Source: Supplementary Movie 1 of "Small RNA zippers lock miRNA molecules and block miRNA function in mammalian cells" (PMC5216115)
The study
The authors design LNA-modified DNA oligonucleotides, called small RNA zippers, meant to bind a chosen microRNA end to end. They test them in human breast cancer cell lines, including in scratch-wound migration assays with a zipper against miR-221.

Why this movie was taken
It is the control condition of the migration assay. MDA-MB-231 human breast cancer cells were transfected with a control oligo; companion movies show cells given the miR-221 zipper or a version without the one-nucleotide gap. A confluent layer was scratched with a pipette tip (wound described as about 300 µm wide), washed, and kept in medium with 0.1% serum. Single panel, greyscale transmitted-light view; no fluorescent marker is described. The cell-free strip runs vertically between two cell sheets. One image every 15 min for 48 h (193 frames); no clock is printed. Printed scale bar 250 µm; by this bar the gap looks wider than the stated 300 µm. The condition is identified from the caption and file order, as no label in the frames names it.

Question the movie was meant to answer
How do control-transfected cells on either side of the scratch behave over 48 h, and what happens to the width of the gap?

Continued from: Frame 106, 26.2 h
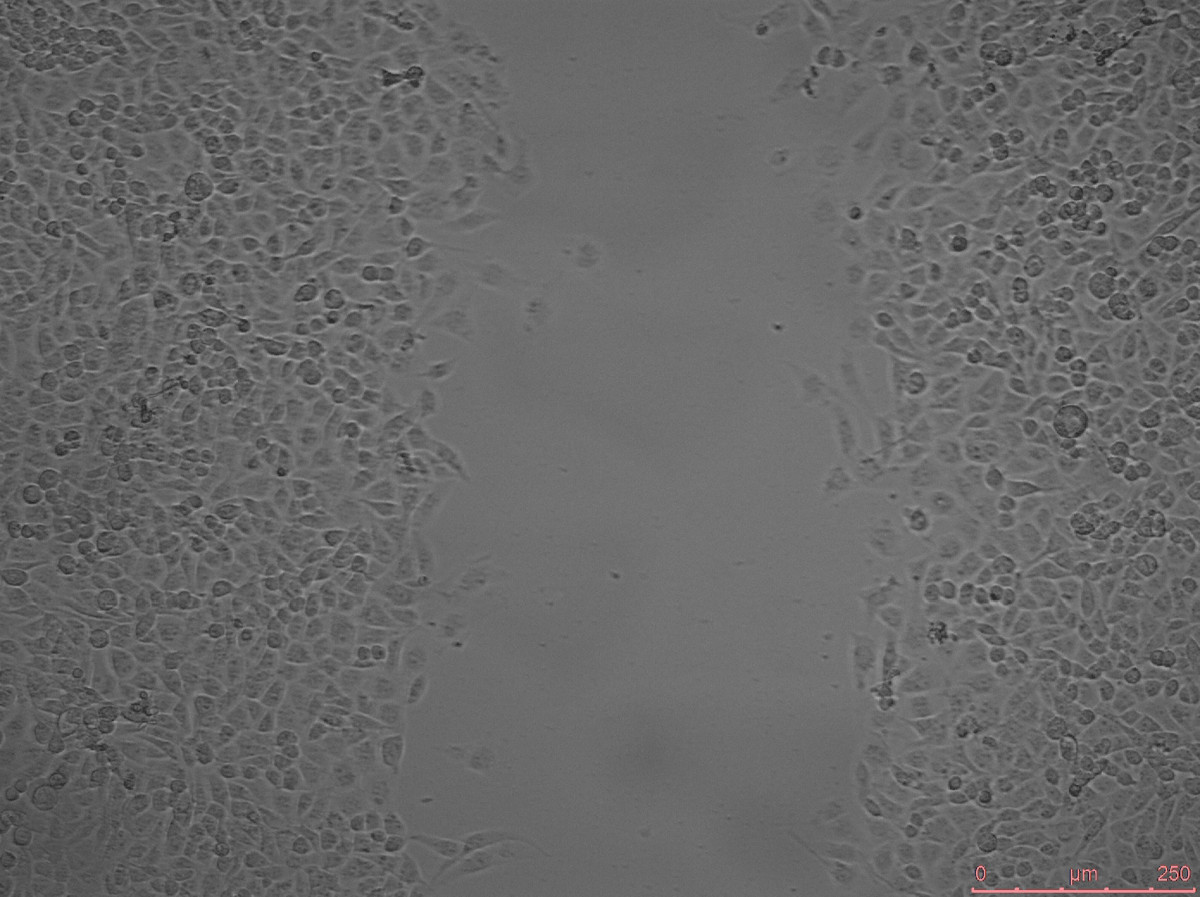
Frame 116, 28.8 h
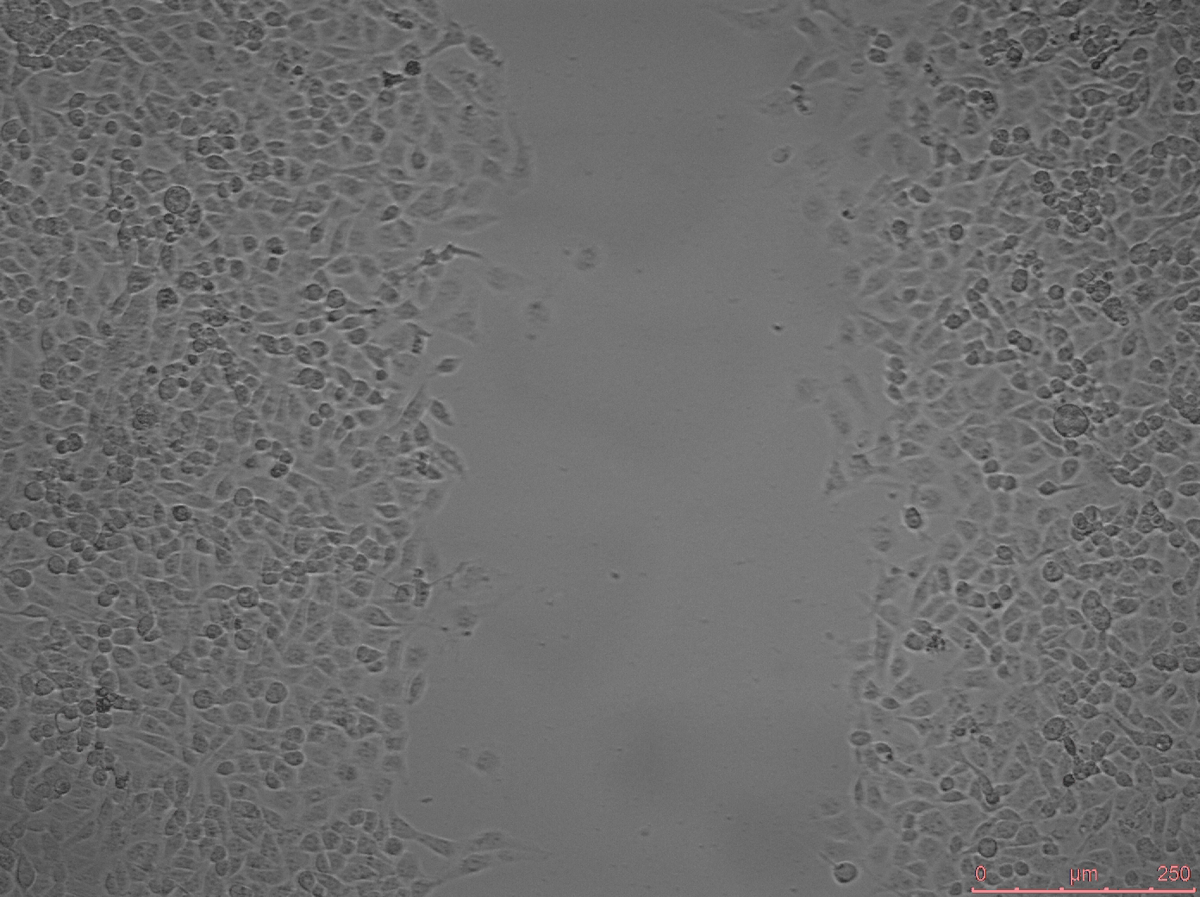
Border cells on the wider-spaced side keep cycling through mitosis while the front advances only slightly, about 10-15 µm in 2.5 h. Just behind the elongated leaders, a round cell appears as a small pair by 26.8 h; the tapered cell beside it then rounds by 27.5 h and is also paired by 28.0 h, leaving a short row of compact cells that have barely begun to re-spread. Near the lower border one cell is a pair by 27.2 h and another by 28.0 h. At the lowest part, a flat cell has become a sphere by 28.8 h with a thin process attached, probably a retraction fibre held by residual integrin adhesions; it may be entering mitosis.

The lumpy body near the lower border gives way by 27.2 h to two joined compact bodies that separate and begin to flatten by 28.0 h. A late division after shedding debris would fit, as would a dying cell floating off a dividing neighbour. On the denser edge, a border cell with a long process into the gap is round by 27.8 h, keeps the process as a thin thread and cleaves along it by 28.5 h. By 28.8 h the gap-side daughter has stretched along that line as a dark spike. In other cells, daughters re-spread along retraction fibres left by the mother (PMC7614879), which probably explains this speed. The first giant is still undivided.

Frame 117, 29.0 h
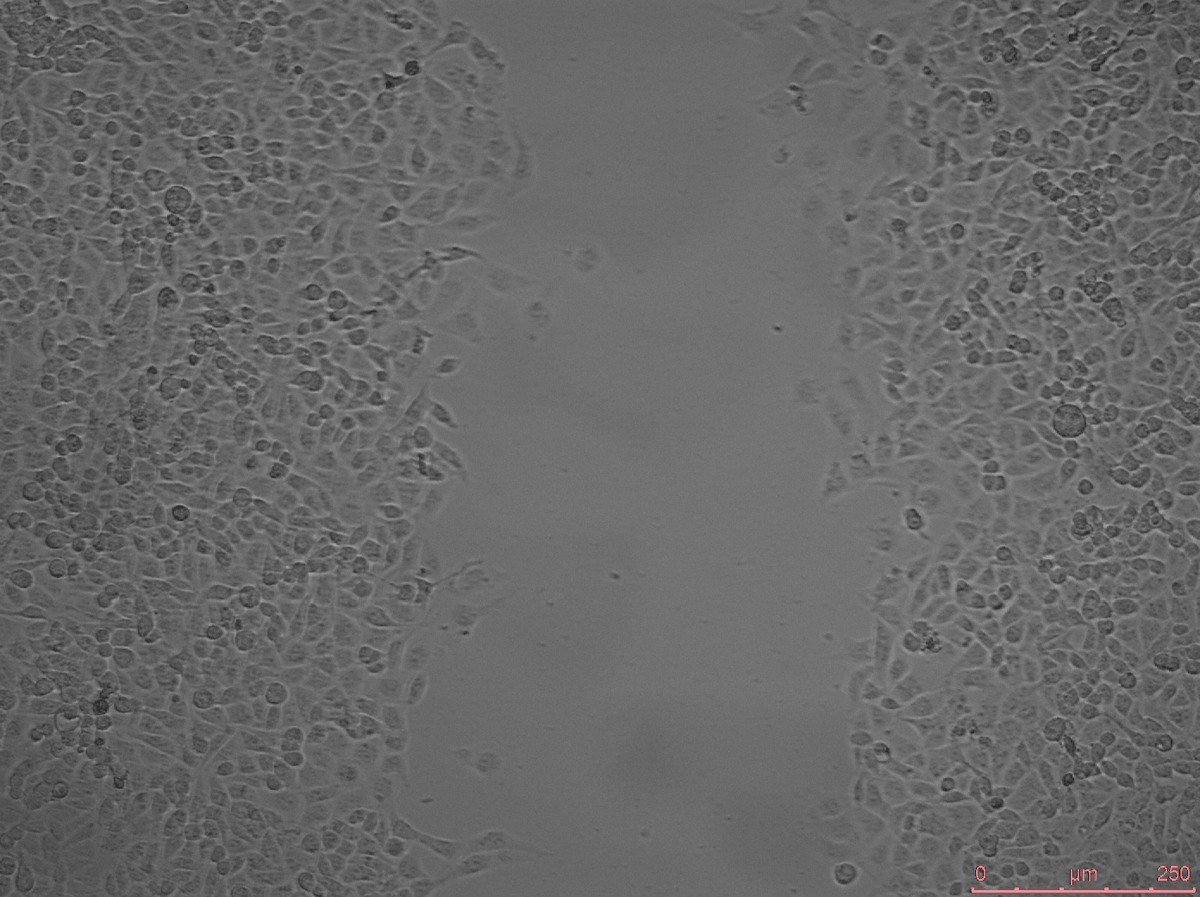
The front does not measurably advance in these 15 min, as expected at its recent pace, but daughters of recent divisions change adhesion and shape much faster. On the denser edge, the gap-side daughter thickens from a dark spike into a spindle-shaped cell pointing into the gap while its sister stretches inward, so the two re-spread along their division axis, probably on fibres left by the mother.

Inside the wider-spaced sheet, below the giant cell, a small daughter cell from a division at about 28.0 h moves roughly 40 µm along its long process, away from the wound, and ends as a compact round body with the process gone. It had already been sliding slowly the same way, which makes a swap between two cells unlikely. Its rear probably lost its grip and actomyosin tension pulled the body toward the still-anchored tip. That displacement far exceeds the front's advance, but it points away from the gap.

At the lower border, the sphere's thin process is no longer evident, which fits a retraction fibre releasing; the cell has not divided. The short row of compact post-mitotic cells looks slightly broader, perhaps starting to re-spread. The first giant cell stays spherical and undivided.

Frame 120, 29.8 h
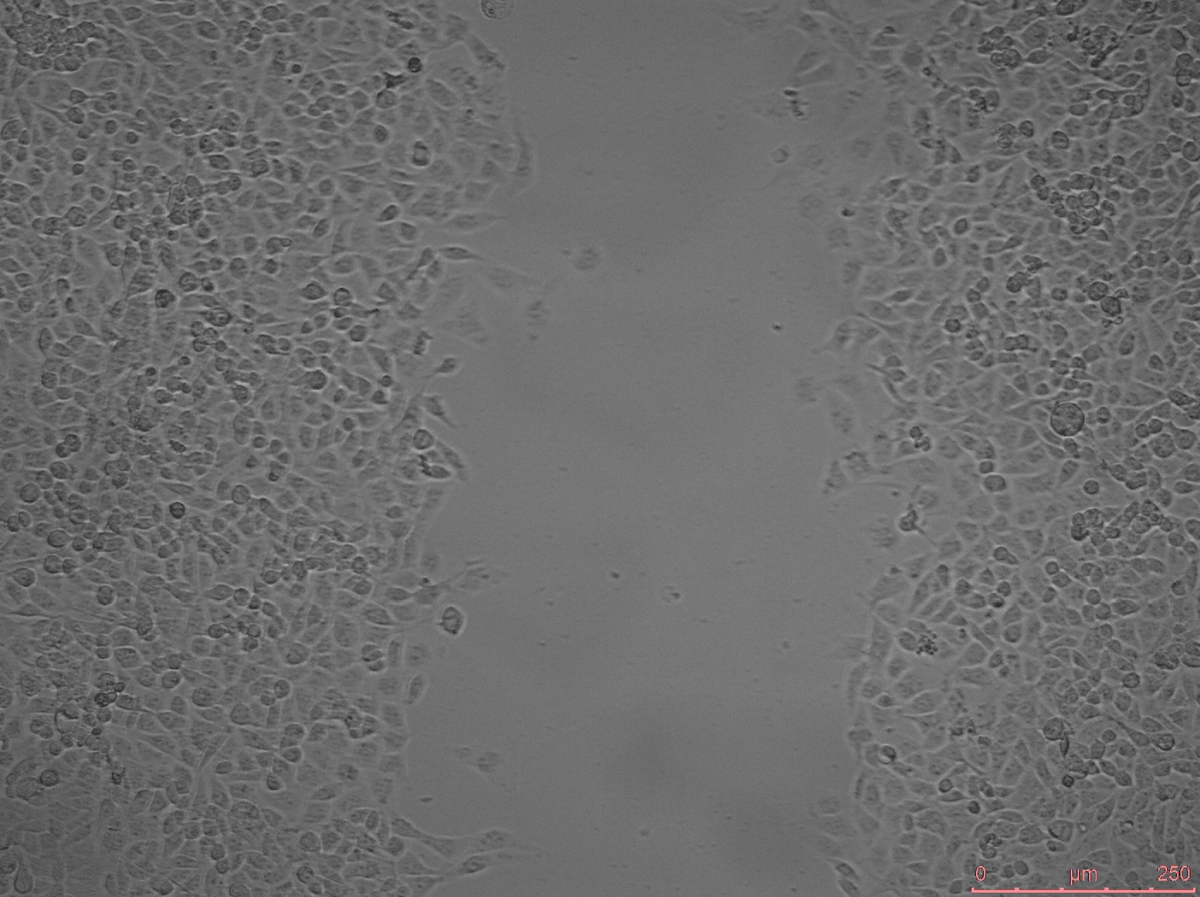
Border cells on both sides pass through mitosis while the gap keeps its width, so shape change still outpaces migration. The sphere at the lowest part of the wider-spaced border becomes a pair by 29.2 h and elongates by 29.8 h, confirming that it was mitotic and showing that early re-spreading can be quick. The compact post-mitotic row higher on this border now sends thin points toward the gap, probably as Rac-driven protrusions and new adhesions form; they have not yet moved the front.

On the denser border, a spread cell contracts to an angular body by 29.5 h and is nearly round by 29.8 h, fitting mitotic entry, though it has not divided. Deep in that sheet, a large sphere gives way to a lobed cluster by 29.2 h; multipolar division of a polyploid cell or apoptotic blebbing could explain it.

A dark cell behind the wider-spaced edge, round since at least 13.8 h, lengthens its thin processes and grows small knobs; residual tethers, re-attachment or early blebbing would all fit. The first giant stays undivided.

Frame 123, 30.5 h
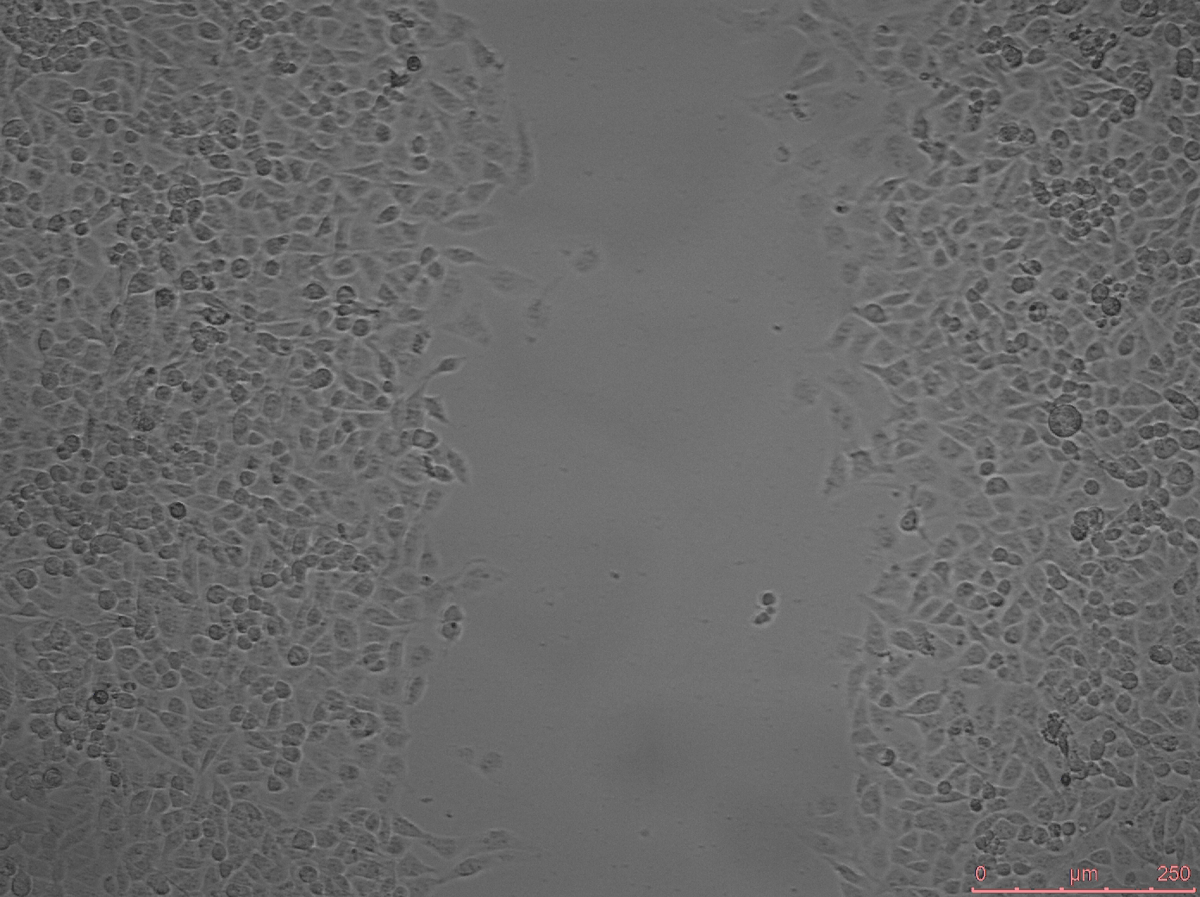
The border cells still make no measurable headway, but a loose cluster of rounded bodies drifts past them. It lies over the wider-spaced edge at 29.8 h, though it was not there 15 min earlier; by 30.0 h what is probably the same cluster is in the gap about 160 µm away. It shifts about another 100 µm by 30.2 h, then barely moves. This is far too fast for crawling, so weakly adherent or dying cells that came loose elsewhere are probably being carried by fluid; the border itself loses no visible cell.

On the denser border, the rounded cell is a pair by 30.2 h, confirming mitosis and placing rounding to cleavage within about 45 min. Opposite, a post-mitotic border cell broadens and keeps its point toward the gap, consistent with renewed adhesion.

The dark round cell retracts most of its knobs but keeps a thin process, so it looks tethered rather than spreading. Deep in the lower part of that sheet, a large rounded cell becomes granular and lobed by 30.5 h, fitting apoptosis, though unproven. The first giant remains undivided.

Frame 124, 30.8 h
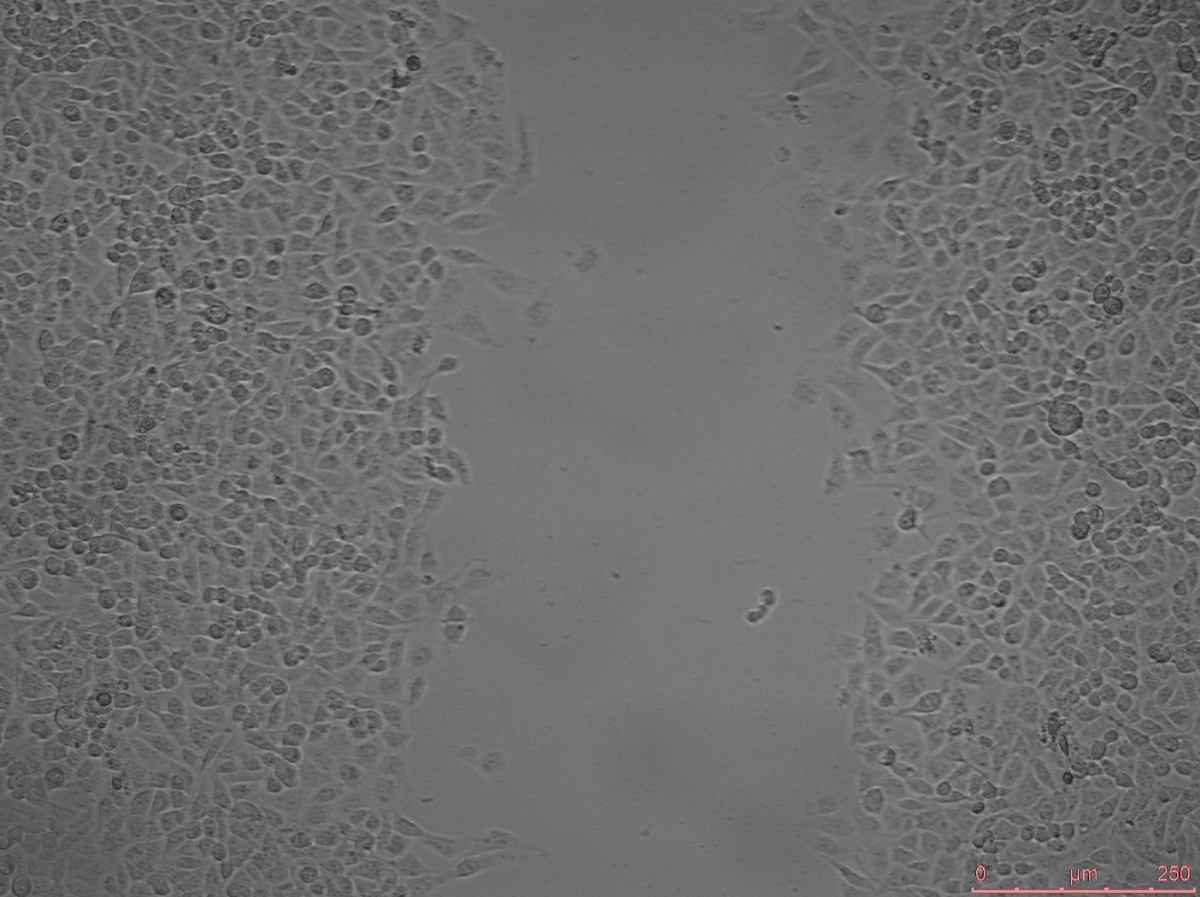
Border cells on both sides are reshaping while the front holds its position, as its recent pace predicts. On the denser border, one leader draws its tapered front into a round body but keeps a thin trailing process. Mitotic rounding would explain this, with most adhesions released while residual integrin contacts hold the tail. Rear retraction during crawling is also possible, and the cell has not divided. Just below it, a round body appears to become two smaller ones, probably by cleavage. A compact pair lower on the same border has not re-spread.

On the wider-spaced border, a pointed oval cell becomes rounder while keeping a short process toward the gap, another possible mitotic entry.

The drifted cluster stays in the gap and shifts only slightly, with no sign of spreading. It is probably resting there without adhering, and it contributes nothing to closure so far. The first giant cell remains spherical and undivided.

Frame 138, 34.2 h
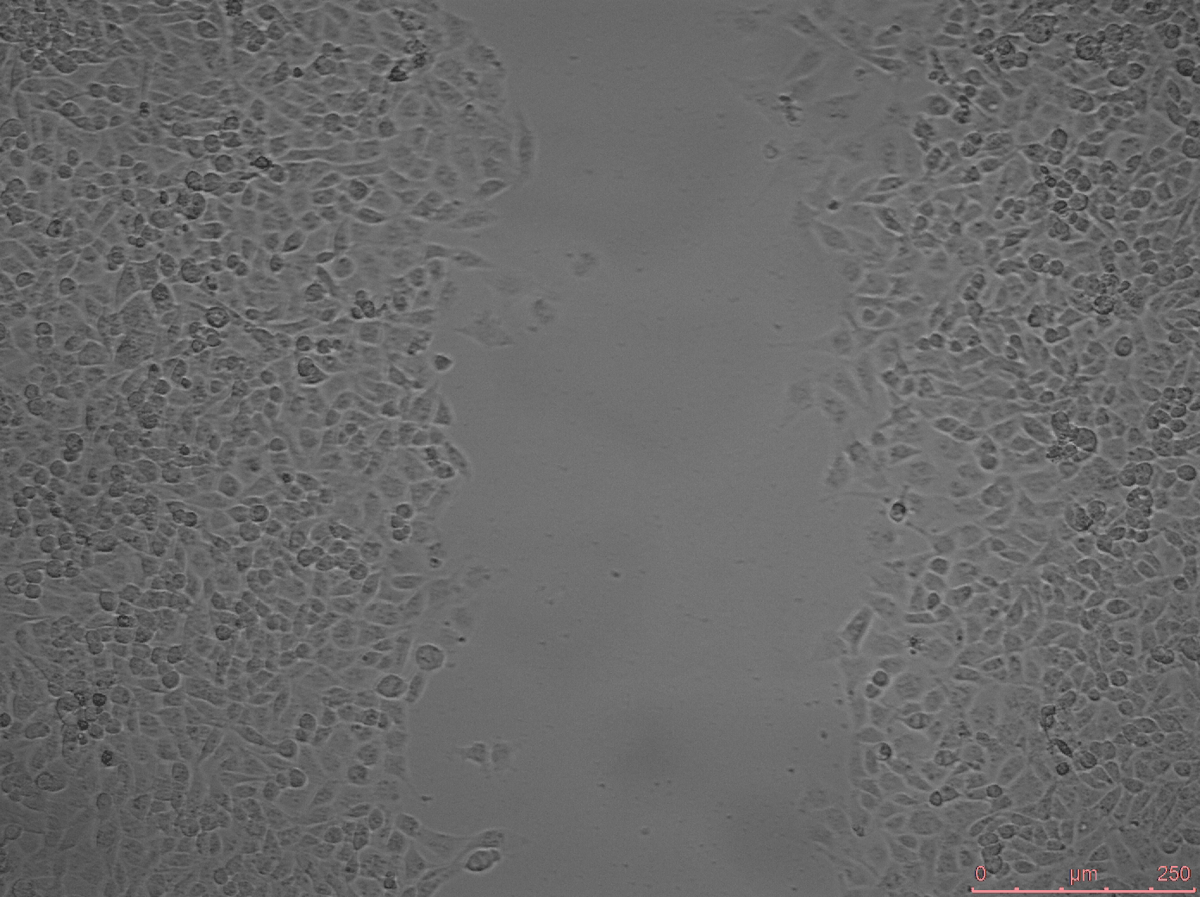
Division still outpaces migration: cells at and within the gap keep dividing while the front advances by less than about 10 µm. Near the upper wider-spaced border, a flat cell contracts by 32.0 h, becomes a pair by 32.5 h and sends out points again by 33.0 h, so adhesions can re-form quickly where space is free. A stray near the lower denser border rounds by 32.5 h, is paired at 33.0 h and re-spreads in place by 33.8 h. This looks like division, so strays can proliferate without migrating.

The drifted cluster moves on and has left the gap by 32.5 h, so it never adhered. On the denser border, the rounded leader stays compact for over 3 h, weakening the mitotic reading, while the lowest leader rounds and two large round cells appear, perhaps entering mitosis.

The first giant cell finally breaks up: it is two-lobed at 32.2 h, several round bodies by 32.5 h and a cluster of small ones by 33.0 h. After such long rounding, death following mitotic arrest is likely, though the two-lobed stage leaves room for an attempted multipolar cleavage first.

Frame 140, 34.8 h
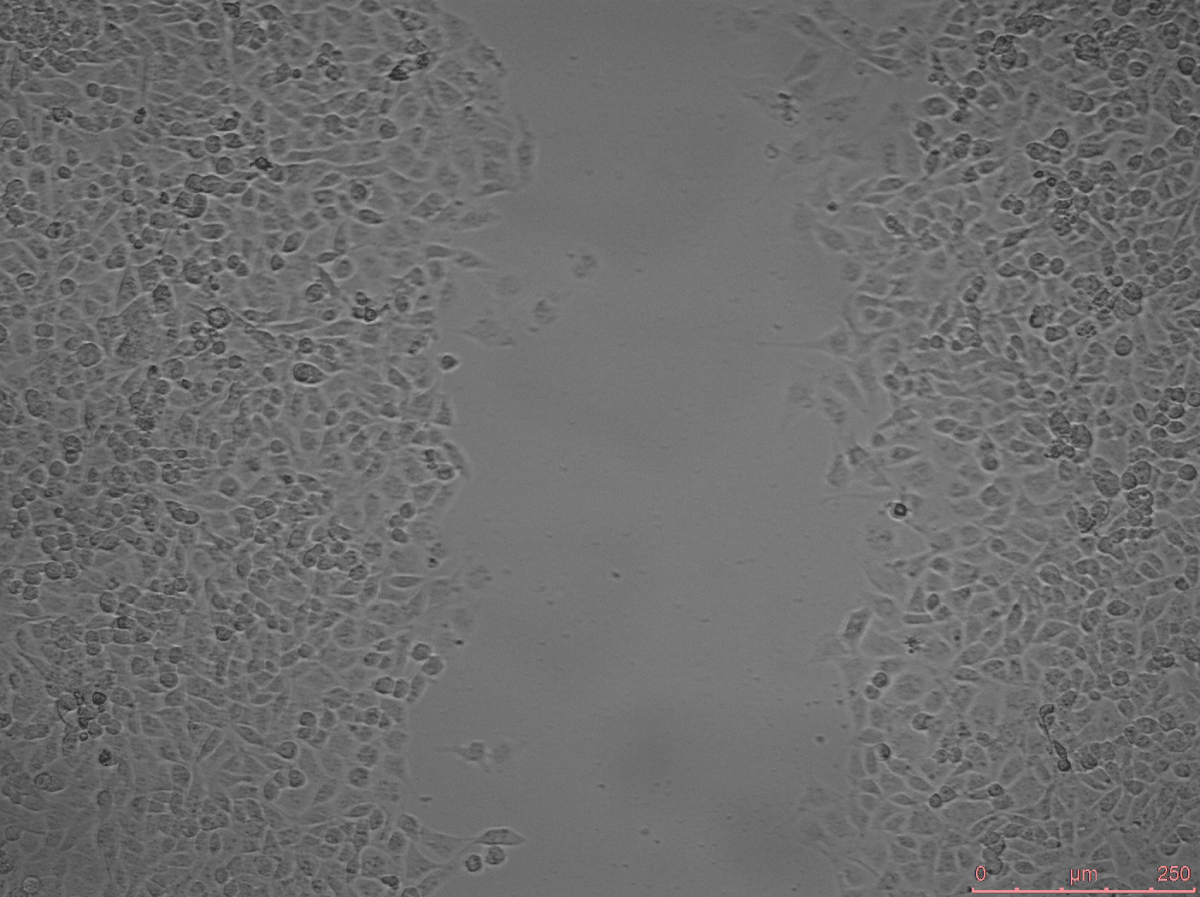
Three border cells along the lower denser edge complete division within half an hour, confirming that the two large round cells and the rounded lowest leader were mitotic. Each single sphere is replaced by two smaller round bodies by 34.8 h. Cleavage is fast because anaphase lets RhoA assemble a contractile actomyosin ring, but the daughters remain compact, so rebuilding adhesions and lamellipodia still lies ahead. This adds cells at the border without measurably narrowing the gap.

The neighbouring spread leader stays flat and tapers into the gap, while one daughter of the divided stray keeps a longer process toward the sheet. Opposite, a border cell holds a thin process far into free space, extended by perhaps 10 µm; its body does not follow, so probing is not yet translocation. The dark round leader higher on the denser edge remains undivided.

Deep in the wider-spaced sheet, some round cells turn granular and lobed, possibly through apoptosis, though crowding prevents certainty.

